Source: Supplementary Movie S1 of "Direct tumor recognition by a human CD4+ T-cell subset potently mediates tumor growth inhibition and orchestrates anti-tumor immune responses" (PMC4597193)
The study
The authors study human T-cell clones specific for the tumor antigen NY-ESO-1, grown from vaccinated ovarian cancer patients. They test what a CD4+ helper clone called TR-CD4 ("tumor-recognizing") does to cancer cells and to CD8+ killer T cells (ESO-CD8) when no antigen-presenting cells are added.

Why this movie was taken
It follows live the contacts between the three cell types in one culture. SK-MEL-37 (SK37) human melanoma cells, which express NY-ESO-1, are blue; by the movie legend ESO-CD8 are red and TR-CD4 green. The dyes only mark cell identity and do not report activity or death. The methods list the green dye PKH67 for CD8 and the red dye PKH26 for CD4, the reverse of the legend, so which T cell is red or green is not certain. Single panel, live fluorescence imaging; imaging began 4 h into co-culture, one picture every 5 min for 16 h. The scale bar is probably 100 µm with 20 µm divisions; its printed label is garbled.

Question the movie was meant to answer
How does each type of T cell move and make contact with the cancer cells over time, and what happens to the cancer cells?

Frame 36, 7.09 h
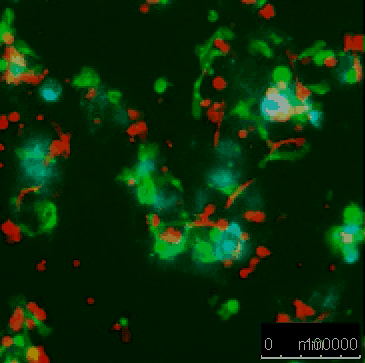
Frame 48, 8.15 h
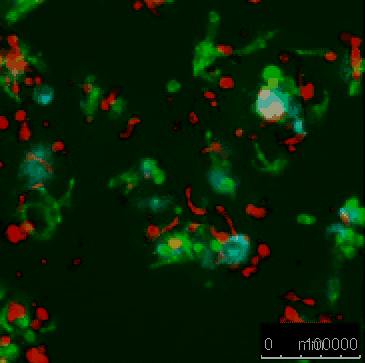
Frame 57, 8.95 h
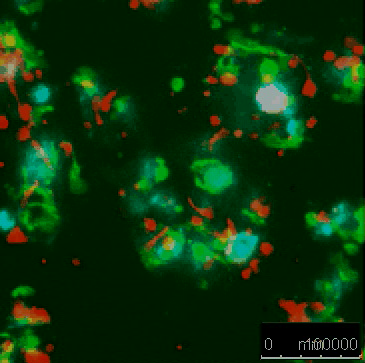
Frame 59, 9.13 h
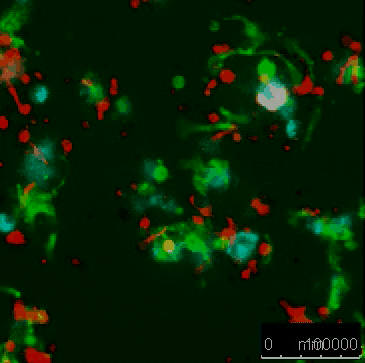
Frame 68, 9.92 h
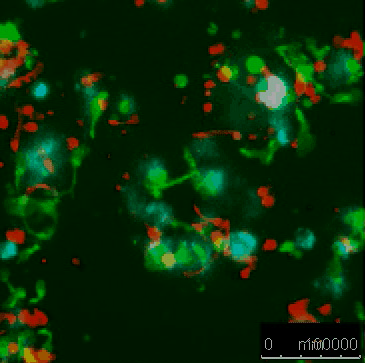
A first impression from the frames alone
A TR-CD4 ring persists for almost 3 h around an apparently empty centre. Seen: from 7.09 to 9.92 h TR-CD4 label forms a closed or nearly closed loop, roughly 30-40 µm across, in almost the same place. It opens and re-forms (clear at 7.18, 8.07, 8.51 and 9.48 h), often with ESO-CD8 along its upper edge. The centre stays dark. The notes do not describe it. Other TR-CD4 shapes here usually last minutes. Inference: one or more helpers may circle the rim of a very thin or unlabelled melanoma cell, or surround cleared or dead material. A stationary, stretched or vacuolated T cell is also possible.

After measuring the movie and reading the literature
Moving T cells ring one barely stained object
At one spot in one movie, shifting green T-cell label outlined a seemingly empty circle for about three hours, and faint tumor dye suggests that a dim object was already there before the ring formed.

The first reader saw a ring of green T-cell label around an apparently empty centre. The ring is real; the emptiness is doubtful. All of this rests on one ring in one movie, without transmitted light or a control.

Green label bends around a spot below the large left-hand melanoma cell at about 6.5-7 h and closes at frame 37. With short openings it covers most of the circle to frame 68, returns at frames 74-75 and is gone by frame 80. It is about 32 µm across if the bar is 100 µm. No unrelated position in a 694-position grid held a dark-centred ring half as long, although I set the thresholds after seeing this site. The centre is not reliably dark: it was below half of the rim in only 16 of 33 frames.

What is being ringed? The strongly brightened blue channel shows a faint rim or arc around a dark core here before the ring formed, in 10 of 12 chosen frames and nearly closed in about five. Four early boxes had the blue-to-green ratio of melanoma, 0.51-0.67, rather than that of T cells, 0.01-0.06. Against this, in an unselected early series only 10 of 18 frames had melanoma-like colour, and it was mostly lost just before the ring; the site's mean blue is not exceptional; and the match in place is by eye, since an automatic fit failed. I still judge that a dim object was there first, most simply a poorly labelled, flat or vacuolated SK37 cell or a process of the cell above. Debris or an unlabelled body wrapped in melanoma membrane fits nearly as well.

How is the ring kept up? Its pattern changes almost completely between pictures, which speaks against one fixed T cell. No steady rotation was found, but synthetic tests show that irregular fast circling would be missed. Relay and circling cannot be separated, and the fate of the object is unresolved. A larger, incomplete ring at upper right is only weak support, because a crowded place scored the same.

The paper describes TR-CD4 moving constantly with brief contacts, and mixed clusters; Fig. 4A shows endpoint clusters only. T-cell mantles round single tumor cells are known from Hodgkin's lines, and serial visits from CD8 cells on melanoma. What remains new is one time-lapse example of mobile label holding a ring in place. The dye conflict leaves even CD4 identity open. Phase contrast and faster imaging of sparsely labelled cells would settle it.

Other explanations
1. Steady circulation: not supported; best-rotation correlation 0.11 at 0 degrees against a shuffled 95% level of 0.17. The test found 5 of 6 synthetic cases and missed the most irregular one, so irregular fast circling remains possible. ~20% (may hold together with the main explanation).
2. One stretched or vacuolated stationary T cell: against, the pattern changes and pieces join and leave. ~7%.
3. Debris, or an unlabelled body wrapped by melanoma membrane or process: fits the dark core and rim as well. ~20%. Fate of the object is unproved: melanoma-coloured dim pixels average 139 in frames 1-12, 24 in 25-35 (so the fall begins before the ring closes), 11-35 in 36-69, and 66 in 81-92. Nearby bright blue cell may add glow later.
4. Chance arrangement at an empty place: against, no unrelated position of 694 came near, though thresholds were set after the fact. ~5%.
5. Drift, repeated frames or display scaling: against, debris stays put and content changes. <2%.
6. Swapped colours, so green is CD8: unresolved. Methods give PKH67 to CD8 and PKH26 to CD4; Fig. 4A and the movie legend say CD4 green.

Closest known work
Nearest: PMC2247017 (opened): complete or incomplete mantles of lymphocytes, including CD4 and CD8 T cells, round single Hodgkin's line cells. Same: a T-cell ring round one tumor cell. Differs: rosette preparations with allogeneic lymphocytes, no time-lapse in the passages read. Left as new here: one time-lapse example in which the label is mobile, yet the ring holds its place for ~3 h. 
PMC8410835 (opened): several CTL in turn visit one melanoma cell and damage adds up; CD8, no ring in the passages read. 
PMC8100528 (opened): 'scanning' CD8 T cells crawl over and under astrocytes; neural cells, no ring. 
PMC7669268 (opened): CTL swarm to tumor masses through CCL3/CCL4; CD8, far larger scale. 
PMC4785227 and PMC5003846 (opened): melanoma-CTL systems, no ring in the passages read. 
PMC5173323 (abstract opening only): ring of regulatory T cells round a whole tumor, a different scale.

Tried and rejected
Steady circulation by angular cross-correlation: none found, synthetic control 5 of 6. Automatic circle fit to the early rim: failed, it went to the top edge of the search near the bright cell. Blue mean of the site against dark discs: not exceptional. Fate of the object: inconclusive. Upper-right case as an independent repeat: weak, nearly tied with a crowded place. Ten searches, none of the returned openings describing a moving CD4 ring round one tumor cell. PMC3614903 opened, no matching passage.

